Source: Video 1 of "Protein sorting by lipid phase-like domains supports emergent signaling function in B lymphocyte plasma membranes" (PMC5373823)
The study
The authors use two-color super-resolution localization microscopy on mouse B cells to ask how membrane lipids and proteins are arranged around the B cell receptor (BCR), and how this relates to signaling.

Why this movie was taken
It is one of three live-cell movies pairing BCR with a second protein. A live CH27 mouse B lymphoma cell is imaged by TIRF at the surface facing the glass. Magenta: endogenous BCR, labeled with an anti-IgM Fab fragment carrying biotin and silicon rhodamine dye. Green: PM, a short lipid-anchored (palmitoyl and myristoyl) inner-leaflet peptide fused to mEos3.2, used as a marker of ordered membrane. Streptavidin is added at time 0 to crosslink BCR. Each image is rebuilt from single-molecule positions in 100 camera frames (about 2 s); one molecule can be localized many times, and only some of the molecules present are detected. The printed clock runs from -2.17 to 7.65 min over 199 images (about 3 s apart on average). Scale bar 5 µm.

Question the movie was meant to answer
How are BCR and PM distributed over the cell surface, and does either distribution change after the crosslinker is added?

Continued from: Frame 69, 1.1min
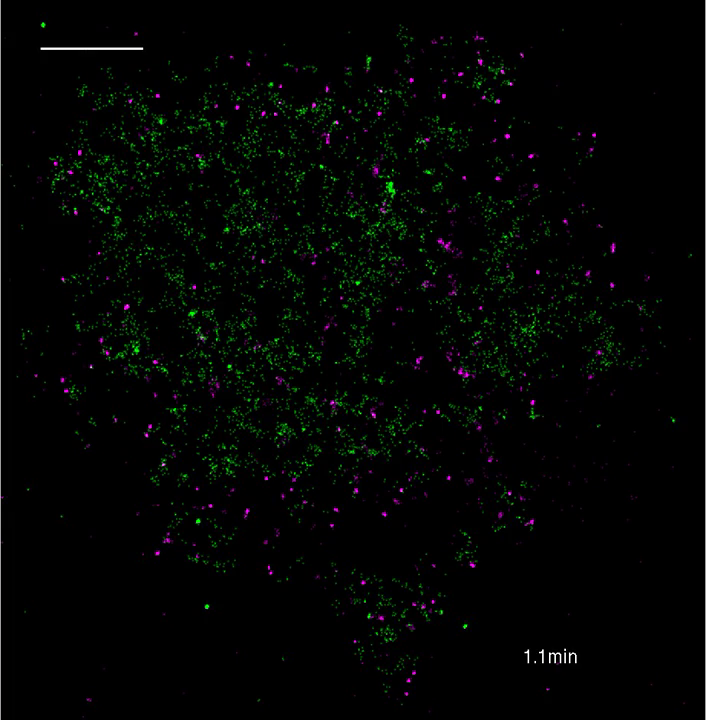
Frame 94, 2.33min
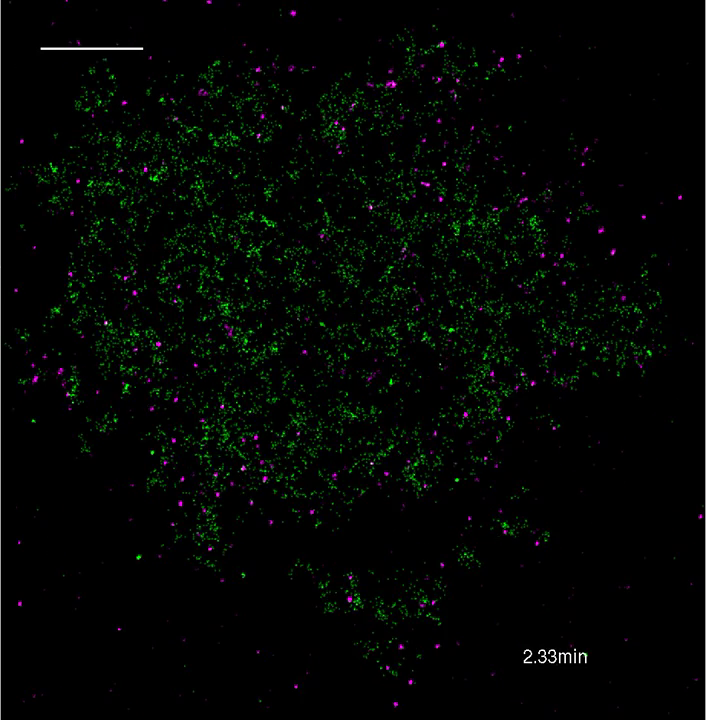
The arrest of BCR has now swept most of the contact and is reaching the centre last. By about 2.3 min after streptavidin, roughly two-thirds of the spots in the outer 5 µm hold their site from image to image, three to four times the resting level. Near the centre about a third do, and faint diffuse patches there show receptors still moving. The loose, strung-out clumps have mostly given way to compact spots. Held sites are mostly new since crosslinking began, which argues that mobile receptors were stopped rather than that fixed ones were merely left behind. The spots remain small and separate, with no cap. Similar compact spots on bare glass, probably stuck label, are about a tenth as dense as those at the margin; immobility alone can produce this look, so receptor number per complex is unknown.

PM stays dispersed and mostly apart from BCR. PM looked gappy around 2 min, then jumped by a third across the whole cell within about 6 s, accompanied by a smaller rise in BCR, so the gaps closed because more molecules were detected. If it is one object, the bright PM patch crossed several microns, lingered away from most BCR, then disappeared, so BCR did not anchor it. Occasional overlaps are compatible with chance; weak recruitment still needs averaging.

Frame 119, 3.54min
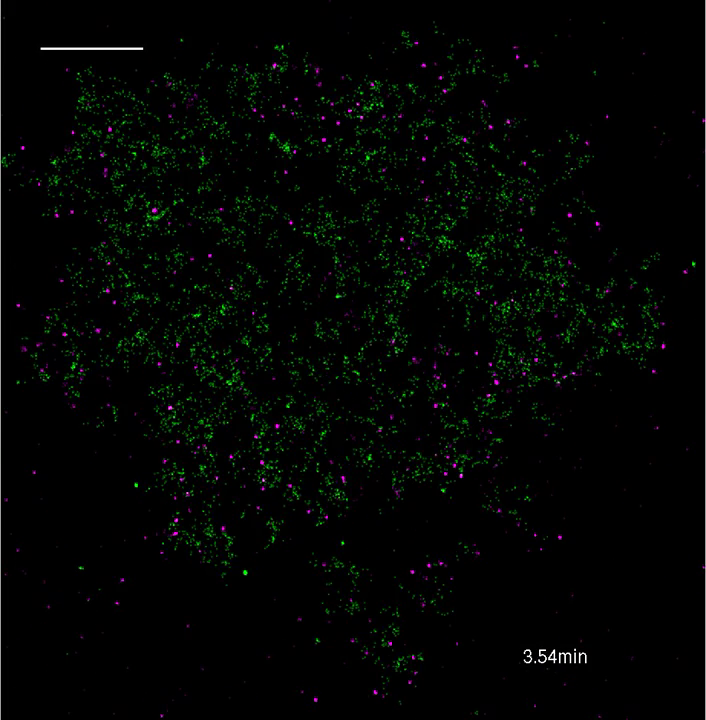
Arrested BCR reaches a plateau, and the centre has now largely caught up: about half of the central BCR spots hold their site, compared with two-thirds nearer the margin. The receptors stay in compact, separate spots without coalescing, still favouring the margin and protrusion over the sparsely occupied centre. Faint, diffuse BCR patches recur in the interior, so some receptors probably escaped bridging or remain mobile in small complexes. In B cells meeting antigen on a surface, actin drives BCR microclusters inward to coalesce [PMC6591008]; no such directed movement is visible here, where the crosslinker is soluble.

PM remains distributed across the contact without concentrating at most BCR spots. Several bright overlaps appeared near the lower right interior around 3 min but were gone about 12 s later, and a PM streak now lies against one BCR spot on the left. These look like brief encounters, though single images cannot exclude weak enrichment.

PM detections climbed by about a third to a maximum near 2.85 min, then fell by a quarter within about 10 s across the whole cell while BCR dipped less. The patchier PM that followed therefore reflects fewer mEos3.2 molecules detected, not PM being displaced by receptors.

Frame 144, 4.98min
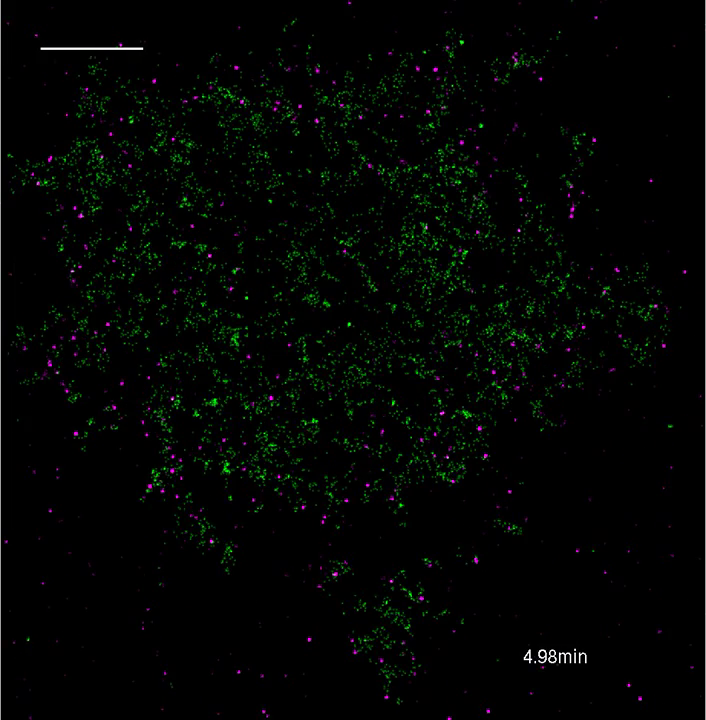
Arrested BCR holds its plateau: nearly 5 min after streptavidin, receptors are still mostly small, separate spots, with no cap or larger cluster. About two-thirds stay in place from one image to the next, and roughly half of the steadily occupied sites were already occupied some 45 s earlier. They remain concentrated along the margin and in the protrusion, while the centre holds about a third of the margin's density. The group of BCR spots in the lower right interior has thinned, but bleaching, infrequent detection or receptor movement could explain that without internalization. A few faint, diffuse BCR patches persist, consistent with some receptors remaining mobile.

PM still shows no lasting gathering at BCR. The streak against a left-hand BCR spot is gone, and a bright overlap that appeared right of the centre about 12 s into the interval had disappeared by 4.2 min. PM detections fell by about an eighth around then and recovered by 4.8 min, and the gaps changed accordingly; BCR was no rarer inside them, which favours uneven sampling over separation of PM from BCR.

The cell's footprint is still remodelling. The lower left lobe has narrowed to a thin strip, suggesting local retraction or lifting, while the large protrusion remains. There is no general contraction to carry BCR inward.

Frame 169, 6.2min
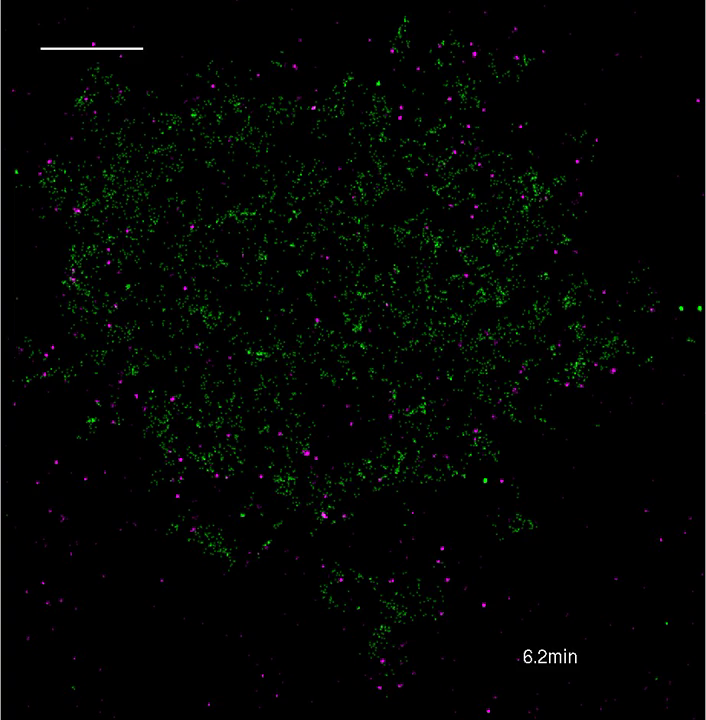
Arrested BCR stays at its plateau: more than 6 min after streptavidin, the receptors remain mostly small, separate spots that favour the margin, with no sign of gathering into a cap. A few brighter BCR spots lie at the lower interior and margin, but similar ones appear and vanish elsewhere, so they do not establish growing complexes. BCR detections are sparser along the upper and left margins, so bleaching, infrequent detection or internalization cannot be separated. Spots on bare glass are now about half as dense as those in the cell's centre, so some central spots may be label stuck beneath the cell; the margin stays well above that level.

PM remains dispersed. One bright PM-BCR overlap in the lower left interior at about 5.6 min was gone by 6.0 min, again resembling a brief encounter rather than lasting recruitment.

In the last few seconds PM has thinned in a lower central gap several microns wide that BCR barely occupies. Total PM detections have dipped by about a tenth over the same seconds, so sparse sampling is the simplest reading, with no sign of displacement by receptors. The lower left lobe varied from image to image but persists as a PM-bearing patch, so my suggestion of retraction looks less secure.

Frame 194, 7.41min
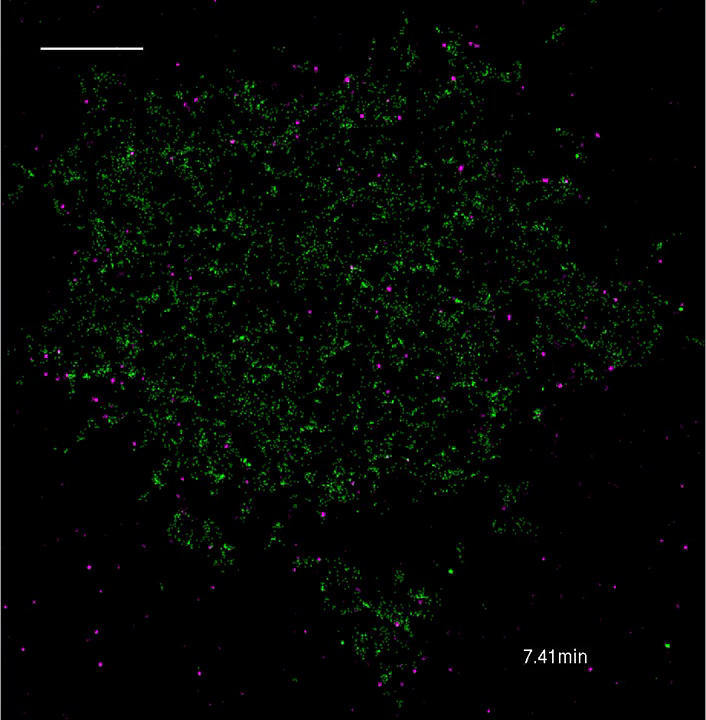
Arrested BCR remains at its plateau more than 7 min after streptavidin. Receptors are still small, separate spots, densest along the margin and in outlying contacts, with no cap. A loose BCR patch appeared in the right flank contact at about 6.4 min and was gone by 6.6 min, so some receptors probably remain mobile despite crosslinking. Single spots keep appearing in the centre, so BCR is sparse there rather than excluded.

PM gaps shifted across the interior and one reopened below the centre around 7.2 min, but by 7.4 min PM fills nearly the whole contact, the right flank and the large protrusion more evenly. PM detections rose by about a third across the cell within some 10 s, and BCR detections by about 15%, without either protein changing its layout. More molecules becoming detectable in both channels explains this recovery; PM had not left the gaps.

PM still meets only a few BCR spots at any moment. Crosslinking therefore has not visibly reorganized the membrane on a large scale, though weak enrichment at clusters could be hidden without averaging.

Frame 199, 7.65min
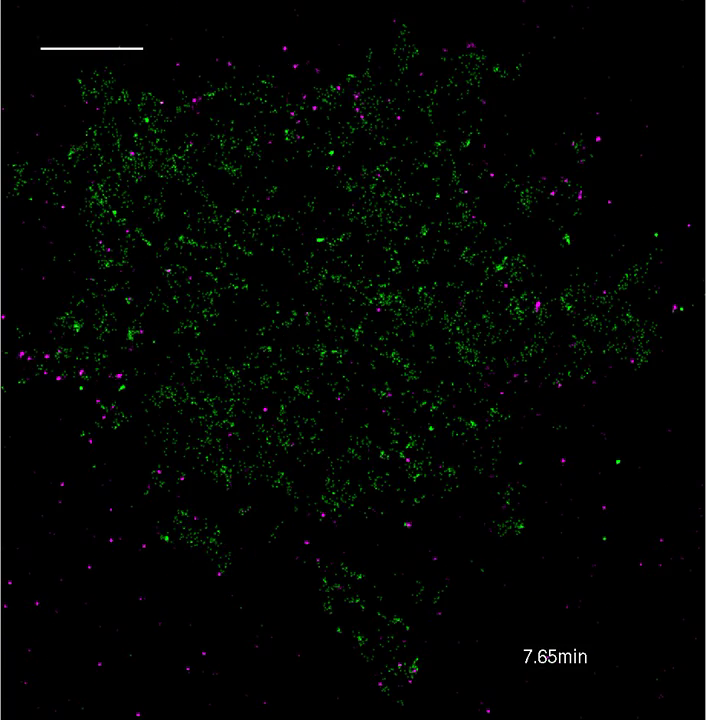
The crosslinked BCR ends the movie at its plateau, as small, separate, mostly immobile spots that have neither coalesced nor formed a cap. A group of BCR spots keeps returning at the left margin, while spots in the interior come and go. A brighter BCR clump now lies near the right flank, but one image does not show a growing complex.

PM thins across the contact and the large protrusion during the last several seconds, and a gap opens left of the centre without BCR filling it. PM detections fell by about a fifth between two successive images and BCR detections by about an eighth with them, so the recovery in my last note was a temporary rise in detection. Fewer detected molecules explain this better than a late response to crosslinking.

One compact PM spot near the centre holds its site for about 4 s without BCR. PM can thus stay put independently of receptors, though a similarly fixed spot on bare glass suggests stuck label could do this.

Overall, the movie supports BCR arrest that spread from the margin inward, without visible large-scale PM redistribution. Weak PM enrichment at clusters would need averaging to detect.

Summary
A B cell senses antigen through BCR. Crosslinked receptors are phosphorylated by Lyn and other Src-family kinases, opposed by phosphatases. PM carries a Lyn-like lipid anchor without a kinase, so it reports where the membrane itself favours ordered-phase components. Signaling was not imaged.

From -2.17 to 0 min, BCR exchanged positions as points and loose clumps, denser toward the margin and in protrusions, while PM was richest in the interior. After streptavidin, BCR first brightened (peak near 0.165 min, about a quarter above rest) without slowing, then lost detections, to about half the resting level by 0.613 min and a third by 1.1 min. Arrest followed from the margin inward: marginal spots held their sites from about 0.5 min, those 2 to 5 µm inside by about 1.1 to 1.5 min, and the centre from about 2 to 3.5 min. From 3.54 to 7.65 min the small, separate spots formed no cap. PM stayed dispersed, with wandering patches and gaps that were redrawn every image or two. PM-BCR overlaps mostly lasted seconds.

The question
The movie answers this partly. Before crosslinking (-2.17 min), both proteins cover the contact, BCR with an outer bias and PM with an interior one, overlapping only occasionally. BCR changes after streptavidin, from moving clouds to compact spots (compare -2.17, 1.1 and 3.54 min): about a fifth of spots hold their site between images at rest, and about two-thirds later. This agrees with slower BCR in similarly labelled CH27 cells [PMC4467025]. Cluster size remains unknown: detections decline, and stuck label, visible on bare glass at 7.65 min, adds immobile spots, up to about half as dense as those in the centre. PM shows no visible large-scale redistribution to BCR (0.371, 3.54 and 7.65 min). Apparent overlap in the rendered images rises slightly as BCR becomes sparse, but equally in the companion movie with the transmembrane peptide TM, so it is not evidence of PM-specific recruitment. Weak enrichment cannot be excluded; it needs cross-correlation of the original localizations, averaged over many clusters and cells.

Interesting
1. BCR arrest spreads from the margin to the centre over one to three minutes. The companion TM and Lyn movies show the same order. Streptavidin may be captured by receptors at the open edge before it penetrates beneath the cell; differences in receptor anchoring could also contribute. I am fairly sure of the order, not its cause. Test by imaging labelled streptavidin under the contact and by varying its concentration.

2. BCR brightens and then loses most of its detections before most receptors stop moving. The steep loss recurs in both companion movies, so it is not peculiar to this cell. Altered dye blinking, bleaching and receptor removal remain possible. Test with buffer-only addition, monovalent streptavidin and a different dye.

3. PM increasingly occupies outlying contacts. An upper-left lobe and the right flank hold mainly BCR at -2.17 min; the lobe more than doubles its share of PM before streptavidin, and the flank gains PM both before and after. Continued spreading, not crosslinking alone, is the likely explanation. Test with no-streptavidin controls, actin inhibitors and a general membrane marker.

4. Interior PM gaps, which could suggest membrane lifting or phase separation, are mostly sampling: their pattern is lost within about 4 s and BCR is not depleted inside them. Large changes in PM filling (0.85, 2.2, 3.0, 7.4 and 7.6 min) are cell-wide and shared by BCR. Confidence is fairly high. Test with a dense membrane dye and interference reflection microscopy.

